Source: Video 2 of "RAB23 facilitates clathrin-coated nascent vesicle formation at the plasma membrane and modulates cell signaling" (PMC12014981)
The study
The authors ask whether the small GTPase RAB23 has a role in membrane trafficking and cell signalling, using human MG-63 cells and primary cells from the skull vault (calvaria) of wild-type and Rab23-/- mouse embryos (E15.5).

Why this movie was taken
It is the Rab23-/- half of a pair; Video 1 shows wild-type cells. Genotype is taken from the caption and file number, as the frames do not print it. Living, serum-starved cells were stained with CellBrite membrane dye (green), given fluorescent transferrin (Alexa 594, red), a cargo taken up with its receptor, for 5 min, washed, then filmed by confocal microscopy (63x oil). Yellow is red and green overlapping. Single panel; "Nuc" marks the nucleus; an arrow may be added by the authors. One image per second for 5 min, stated as 5 to 10 min on the transferrin clock; some file frames are repeats. No clock or scale bar is visible in the two frames seen.

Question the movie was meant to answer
Where is transferrin in a cell lacking RAB23, and how does its distribution behave over the minutes after the pulse?

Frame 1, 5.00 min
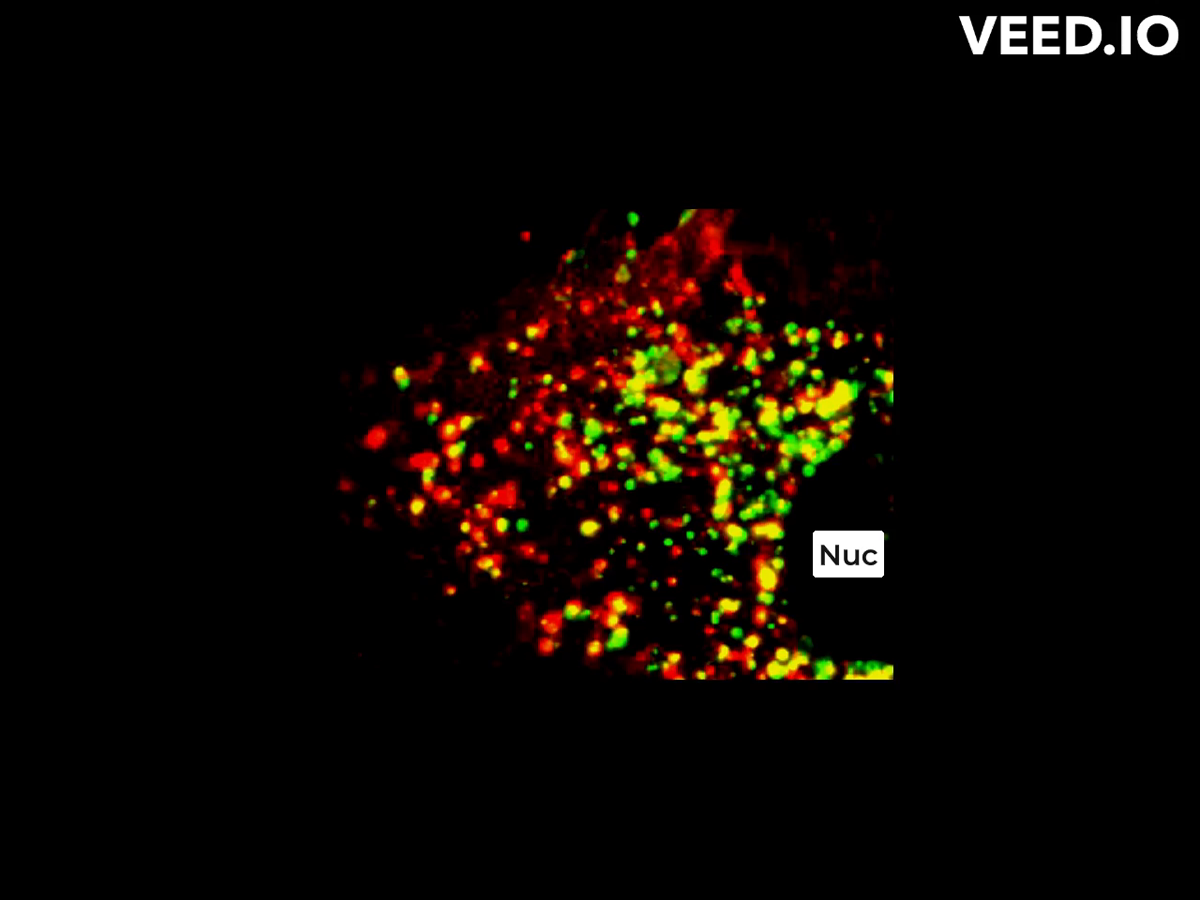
This is part of a calvarial cell from a Rab23-/- mouse embryo, caught while it sorts freshly internalised cargo. Normally, iron-loaded transferrin binds its receptor and enters through clathrin-coated pits. In early endosomes acid strips off the iron, and the receptor carries the iron-free transferrin back to the surface, either directly within minutes or more slowly through recycling endosomes, often near the nucleus. RAB23 is best known as a brake on Hedgehog signalling, and its loss disturbs skull-suture development. The test here is whether its absence alters where transferrin goes after a short pulse.

At the start of filming, much of the transferrin is already inside, in many separate puncta consistent with endosomes. Toward the cell periphery many carry transferrin with little CellBrite; nearer the unstained nucleus, CellBrite-rich and double-positive compartments crowd together, some in clusters. The dye probably reached these by endocytosis from the plasma membrane, so the double-positive ones may be endosomes holding both, although vesicles closer than the resolution limit would also appear to overlap. A diffuse transferrin haze along one margin may be surface-bound or out-of-focus ligand. One frame cannot show movement, or whether this pattern is abnormal without the wild-type cell.

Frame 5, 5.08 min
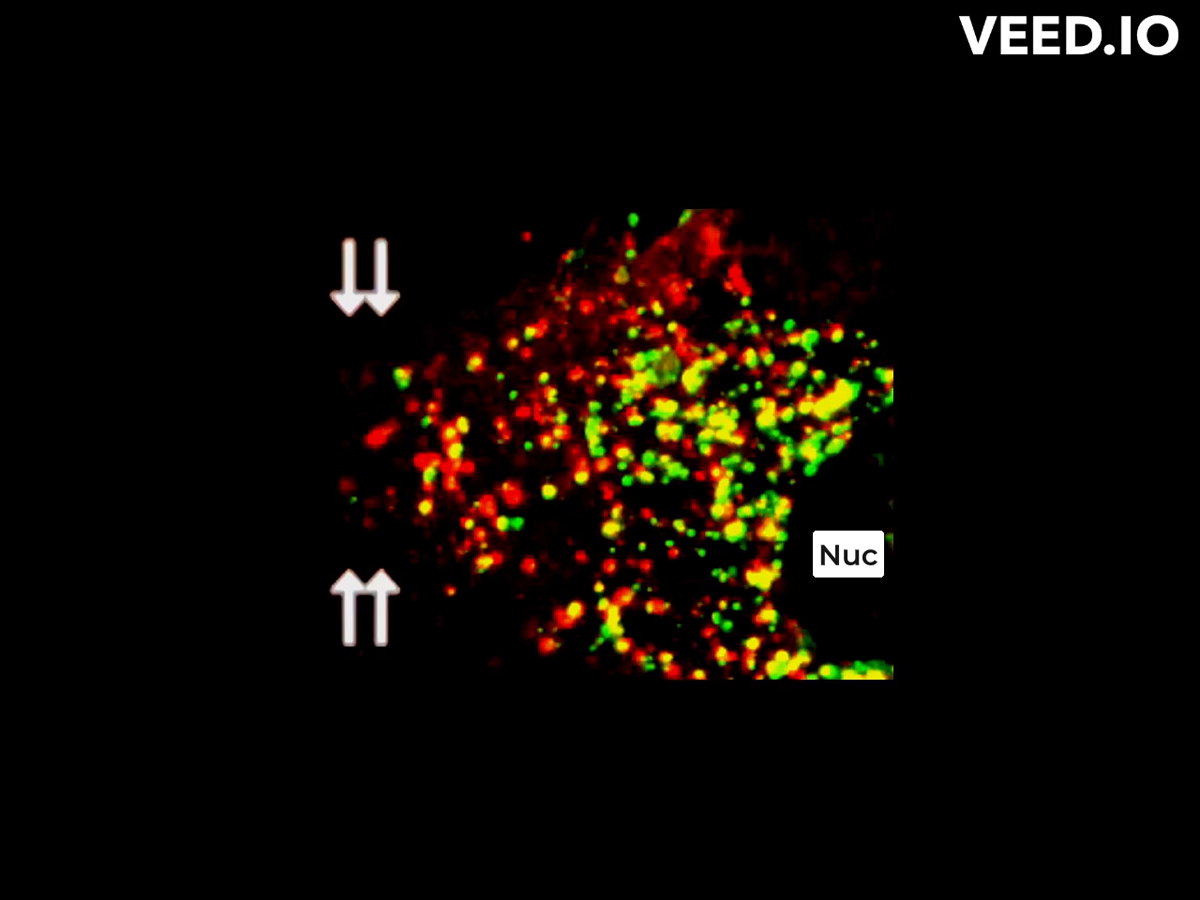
The mutant cell's endosomes are moving, but in short, local steps that do not yet shift transferrin from one part of the cell to another. One large double-positive compartment midway to the nucleus seems to step toward it early on, changes shape and then stays put; with so many similar puncta and so few distinct images, its identity is likely but not certain. In the peripheral zone the authors' arrows bracket, a transferrin-rich punctum closes on its neighbours until they form one patch, and a CellBrite-only vesicle comes to abut a double-positive one. Such contacts could be tethering before fusion, or simply vesicles passing within the resolution limit.

Stop-and-go steps of this kind usually reflect dynein or kinesin pulling endosomes along microtubules, so endosome motility probably does not require RAB23. The juxtanuclear clusters broadly hold their place, and peripheral transferrin remains. A few seconds are too short to judge recycling.

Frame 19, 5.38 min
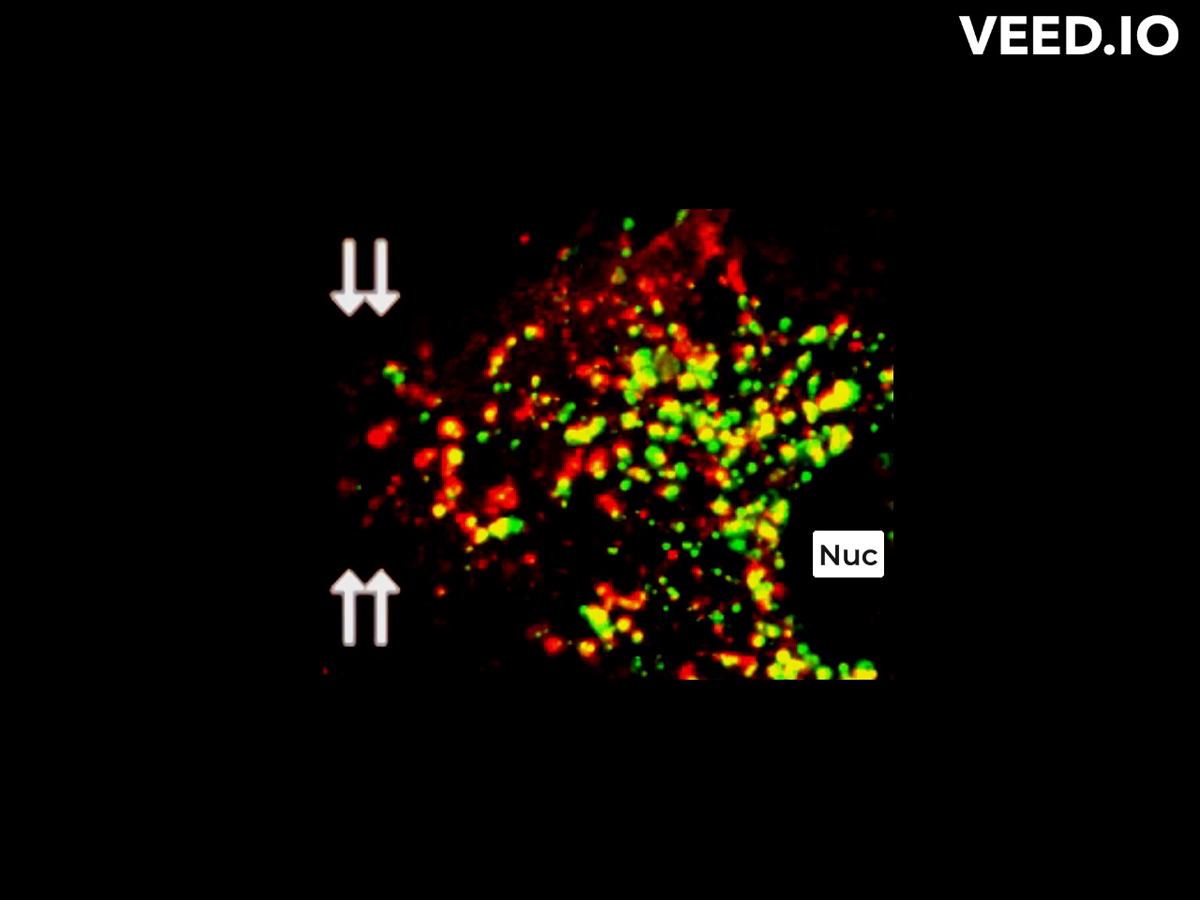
The mutant cell's endosomes keep regrouping locally, and some contacts last while others do not. In the peripheral zone, the transferrin-rich patch opens back into a chain of separate puncta, so at least part of that earlier convergence was probably clustering, not complete fusion. By contrast, the CellBrite-only vesicle and its double-positive neighbour stay together for about 18 seconds, and their double-positive part enlarges as nearby transferrin-bearing puncta come alongside. Such persistence makes chance passage less likely and favours tethering, perhaps with some fusion. In other cells, RAB5 and its tethers drive early endosome fusion; whether they act here is a guess.

Midway to the nucleus, CellBrite-rich and transferrin-bearing compartments also draw together into an elongated double-positive body, while the cluster beside the nucleus is rearranged within its own territory. Transferrin still spans periphery to juxtanuclear region, with no clear net inward shift or loss. Without RAB23, endosomes can evidently still meet and stay in contact, though the frames cannot show whether they do so at a normal rate.

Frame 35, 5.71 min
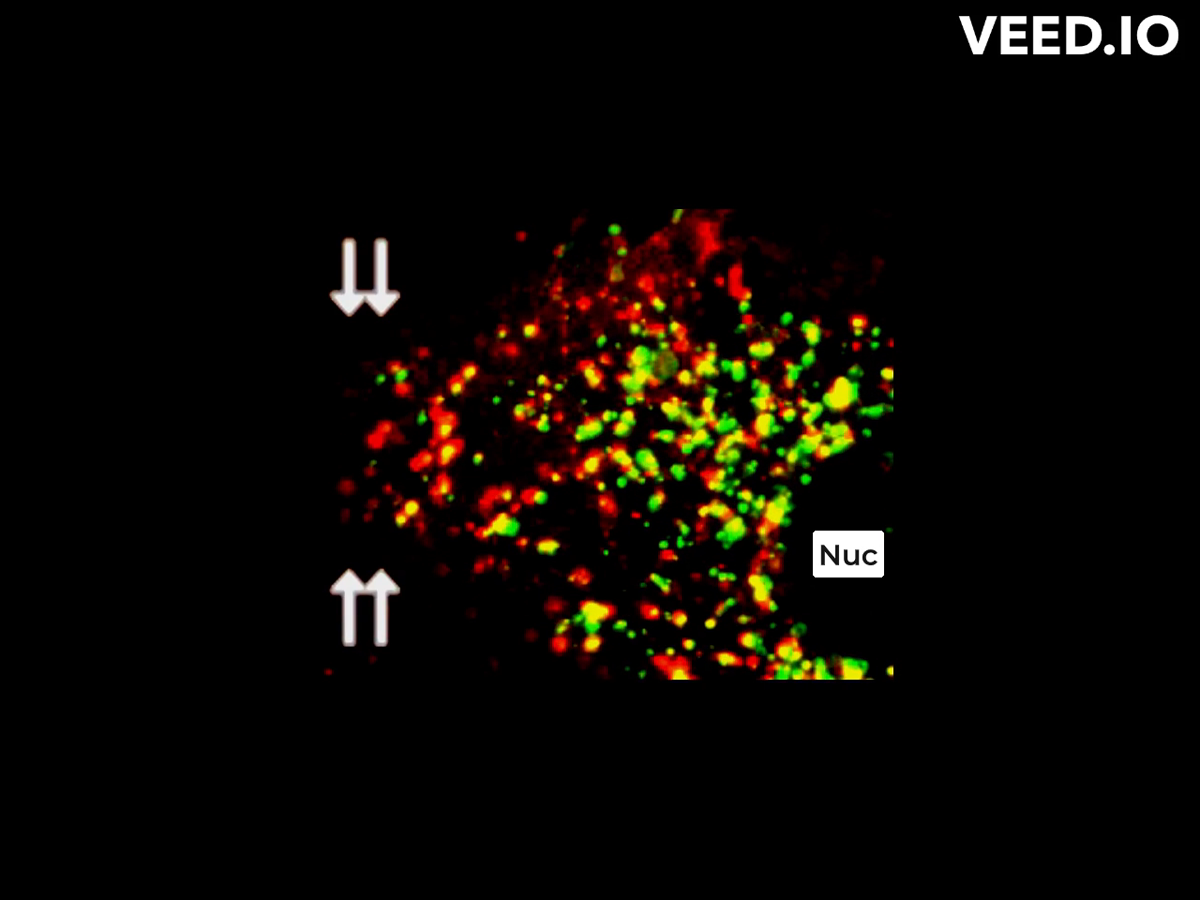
The mutant cell's endosomes shuttle in both directions, and their clusters prove to be temporary. A CellBrite-bearing vesicle from the mid-cytoplasm reaches the transferrin-rich peripheral chain by about 5.46 min but does not settle there: over the next 10 seconds one such vesicle runs back inward, and another lies against the chain, then moves off it and pauses just inward by about 5.63 min. Which vesicle is which is uncertain. In other work, opposing dynein and kinesin on one vesicle are enough to give runs, pauses and reversals of this kind [PMC10662051], which is the probable cause here. At the lower end of the chain, a double-positive endosome also steps outward, without being seen to reach the surface.

Midway to the nucleus, one side of the large double-positive cluster loosens and the elongated body seen earlier shrinks, so part of that gathering was reversible docking or crowding. The CellBrite vesicle and its double-positive neighbour stay together after almost 40 seconds, which favours tethering, but they lose the trailing transferrin puncta. As the pair narrows, at about 5.67 min, a bright double-positive endosome appears beside it and starts inward. It probably came off the pair, by undocking or fission, though the separation falls between two images.

Peripheral transferrin persists without clear net inward transfer.

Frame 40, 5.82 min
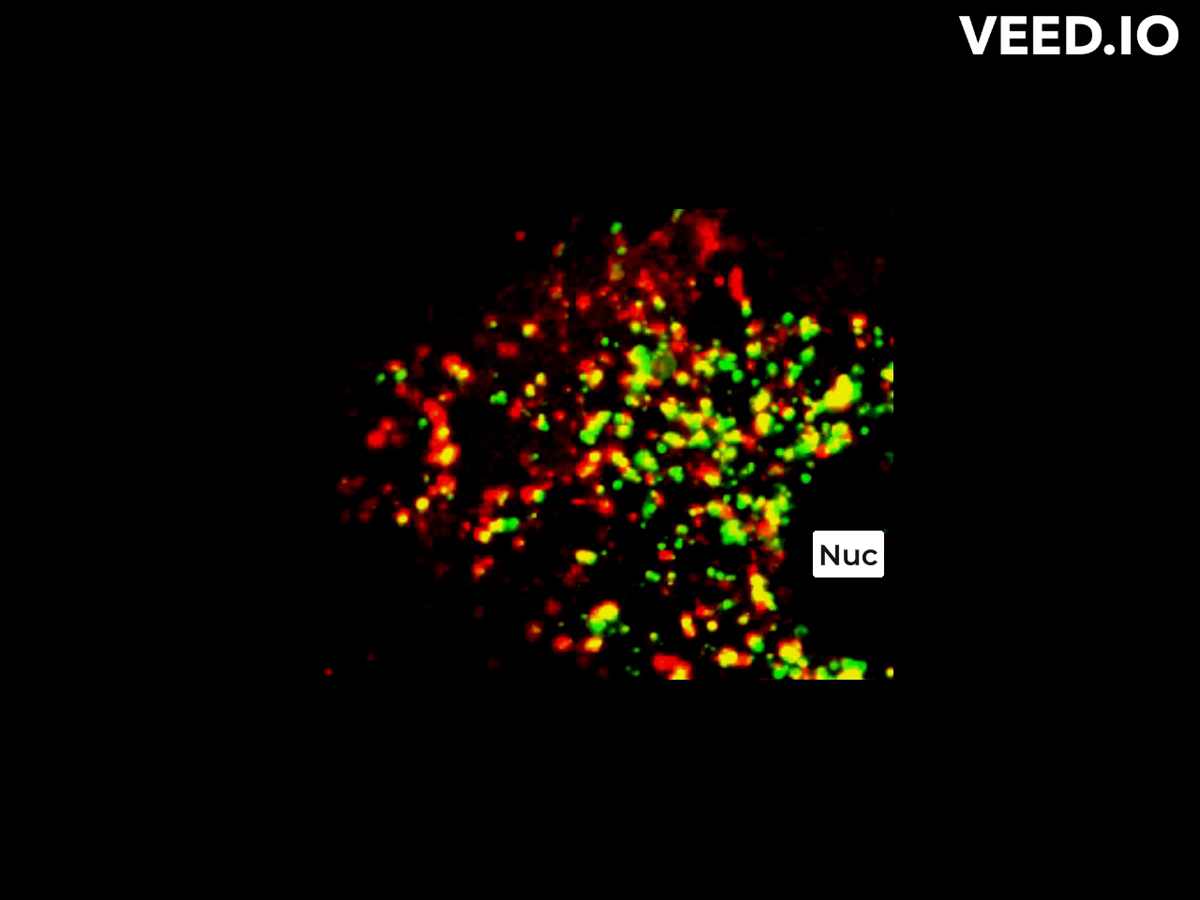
The mutant cell now shows its clearest inward transport so far. The bright double-positive endosome that appeared beside the persistent pair travels nearer the nucleus in successive steps over about six seconds, keeping its shape, which suggests dynein-driven movement along a microtubule. The CellBrite-bearing vesicle that had paused just inward of the transferrin-rich chain also runs further in, each time as a dimmer spot deeper in the cell; its fading makes identity uncertain. The double-positive endosome at the chain's lower end separates from its companion and moves back against the chain, so its earlier outward step was not commitment to the surface.

The persistent CellBrite and double-positive pair stretches, with transferrin toward one end and CellBrite toward the other. This could be a membrane sorting its contents, but tethered vesicles sliding apart would look the same.

Losing RAB23 evidently does not abolish inward movement. Most of the peripheral transferrin chain stays, however, so these individual runs do not amount to bulk transfer.

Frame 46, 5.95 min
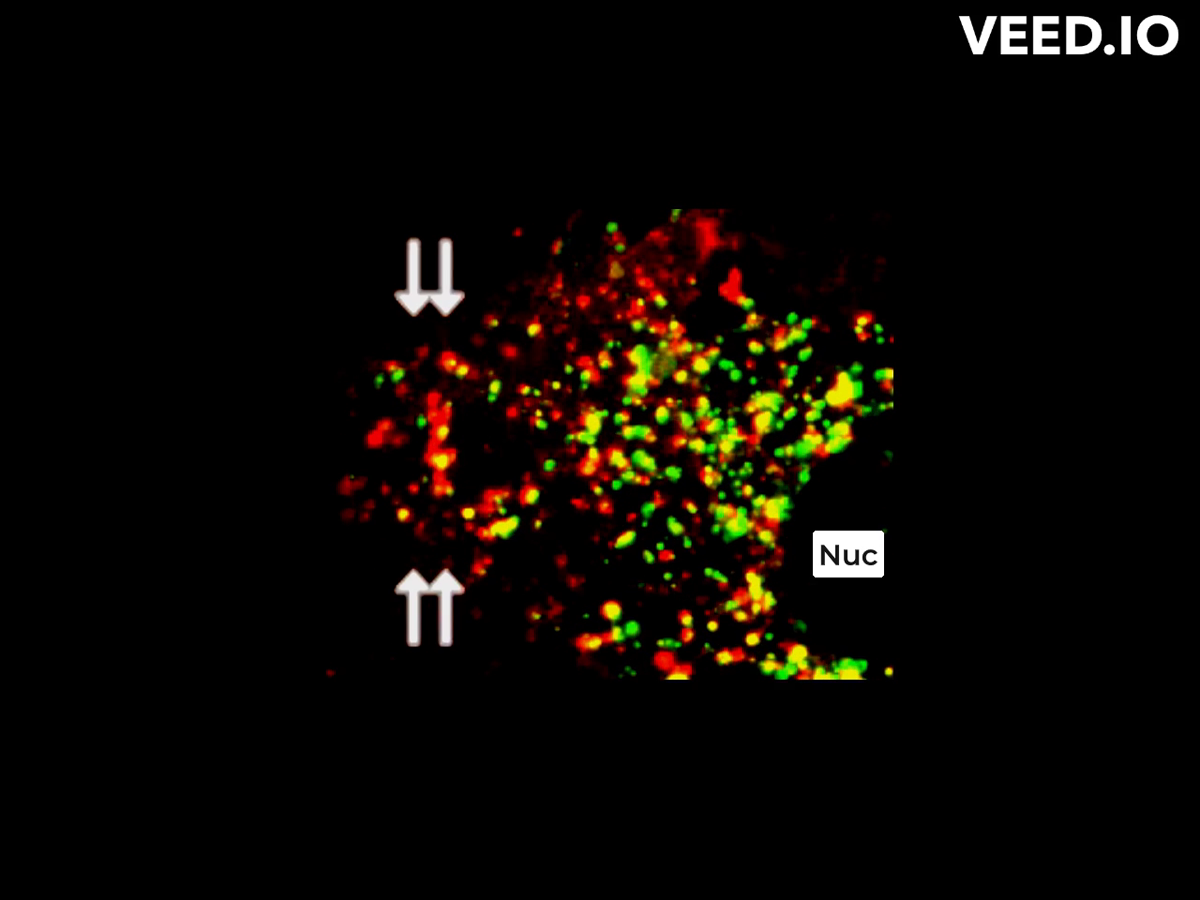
The mutant cell delivers another transferrin-bearing endosome inward while rearranging contacts between compartments. The double-positive endosome at the lower end of the peripheral chain leaves it and moves inward over about six seconds in shrinking steps, stopping beside the transferrin puncta around the persistent CellBrite pair. Another, probably the inward traveller seen before, pauses, then advances again and tilts. Both fit stop-and-go, probably dynein-driven transport that does not require RAB23.

The stretched pair becomes compact, and transferrin now overlaps most of its CellBrite-rich end. That weakens the earlier idea of a membrane sorting its contents apart, and fits fusion with mixing, though one vesicle sliding over another would look similar. Nearer the cell's lower edge, by contrast, a large double-positive compartment parts from its CellBrite-rich neighbour, so that contact was reversible.

The rest of the chain, bracketed by the authors' arrows, stays peripheral. Transferrin therefore leaves this zone endosome by endosome, without clear bulk transfer. The final stillness is probably a repeated image.

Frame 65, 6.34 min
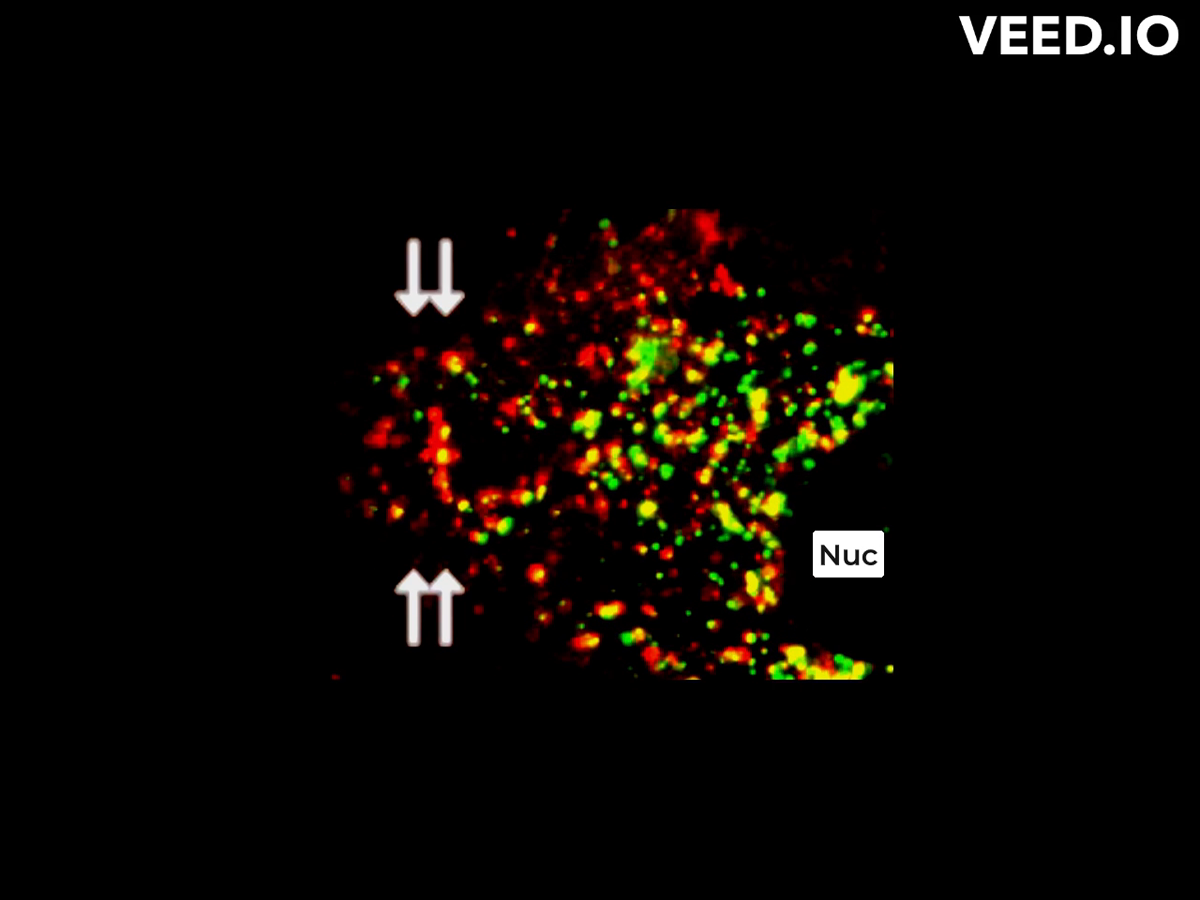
The mutant cell keeps transferrin moving in both directions while its endosomes repeatedly join and part. The compact CellBrite and double-positive body separates into a CellBrite-rich compartment and a smaller double-positive one, so complete, lasting fusion, as I suggested earlier, now looks less likely. Reversible docking fits better, though brief fusion followed by fission remains possible. The endosome that arrived from the peripheral chain stays nearby, next to other transferrin puncta.

Toward the cell's lower edge, a double-positive endosome comes into view and moves outward in shrinking steps over about 13 seconds. This probably reflects kinesin-driven transport, but it is not seen to reach the surface, so recycling is not shown. Closer to the nucleus, double-positive compartments become a round body and an elongated one, which both persist while neighbouring clusters loosen.

The peripheral chain links with inner transferrin puncta in a curved row, perhaps along a shared track, yet most of it stays. Without RAB23, motility and contact continue, still without clear net transfer inward.

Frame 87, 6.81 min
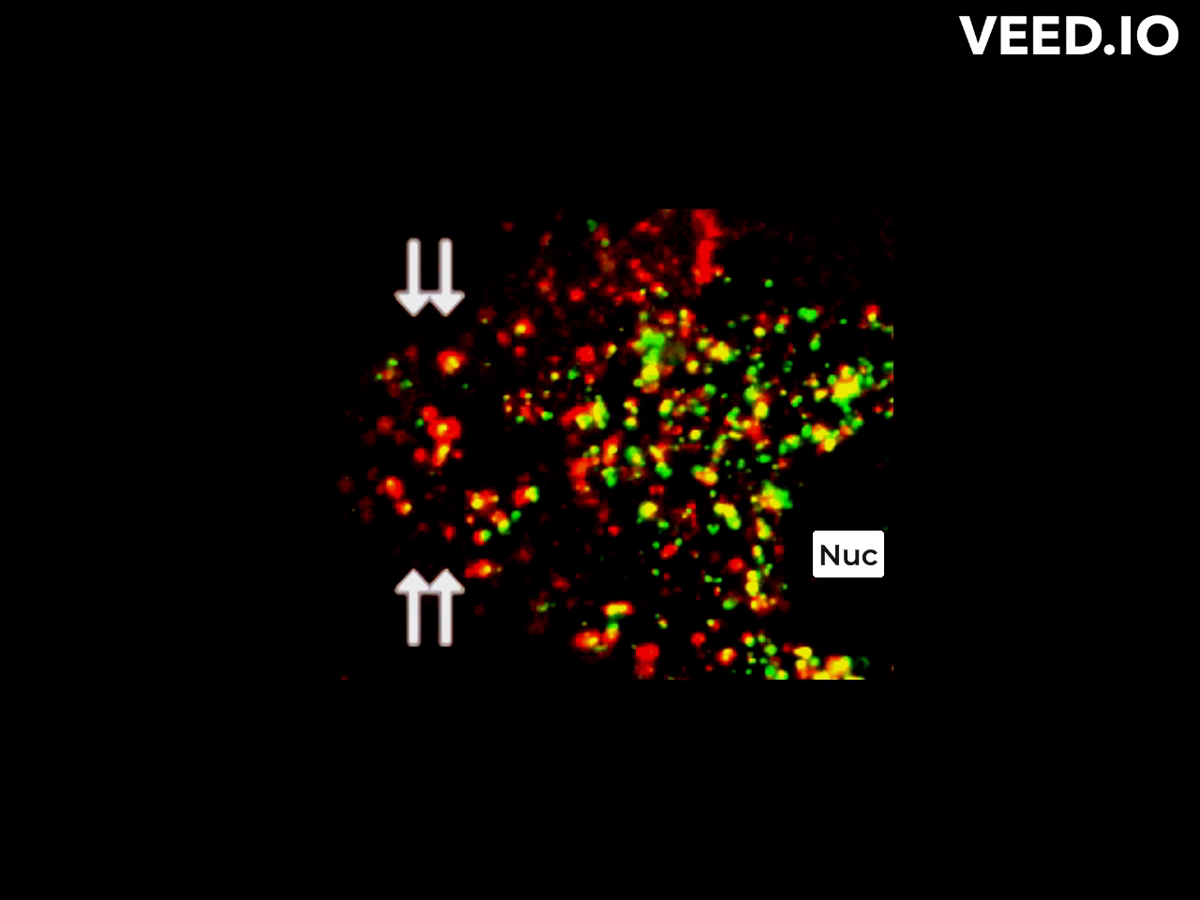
The mutant cell gathers peripheral transferrin without carrying it inward. Between the authors' arrows, the chain draws up within about 15 seconds into a compact cluster of transferrin-rich and double-positive endosomes, which holds until the end. Its lowest punctum separates and probably joins the inner group. The curved row therefore breaks apart; a shared track remains possible, but it was a passing alignment. The cluster keeps a lobed outline, favouring tethering or crowding over complete fusion.

Below it, a double-positive endosome, perhaps the earlier outward mover, steps outward over about five seconds, hesitates, then creeps further toward the periphery. Fast and slow phases suggest intermittent kinesin pulling, with no visible arrival at the surface.

Midway to the nucleus, a lingering transferrin-rich compartment comes to abut its neighbours, while the elongated double-positive compartment nearer the nucleus breaks into smaller puncta. The round body persists. Nearly two minutes into filming, transferrin remains prominent peripherally; whether RAB23 loss causes this retention requires the wild-type comparison.

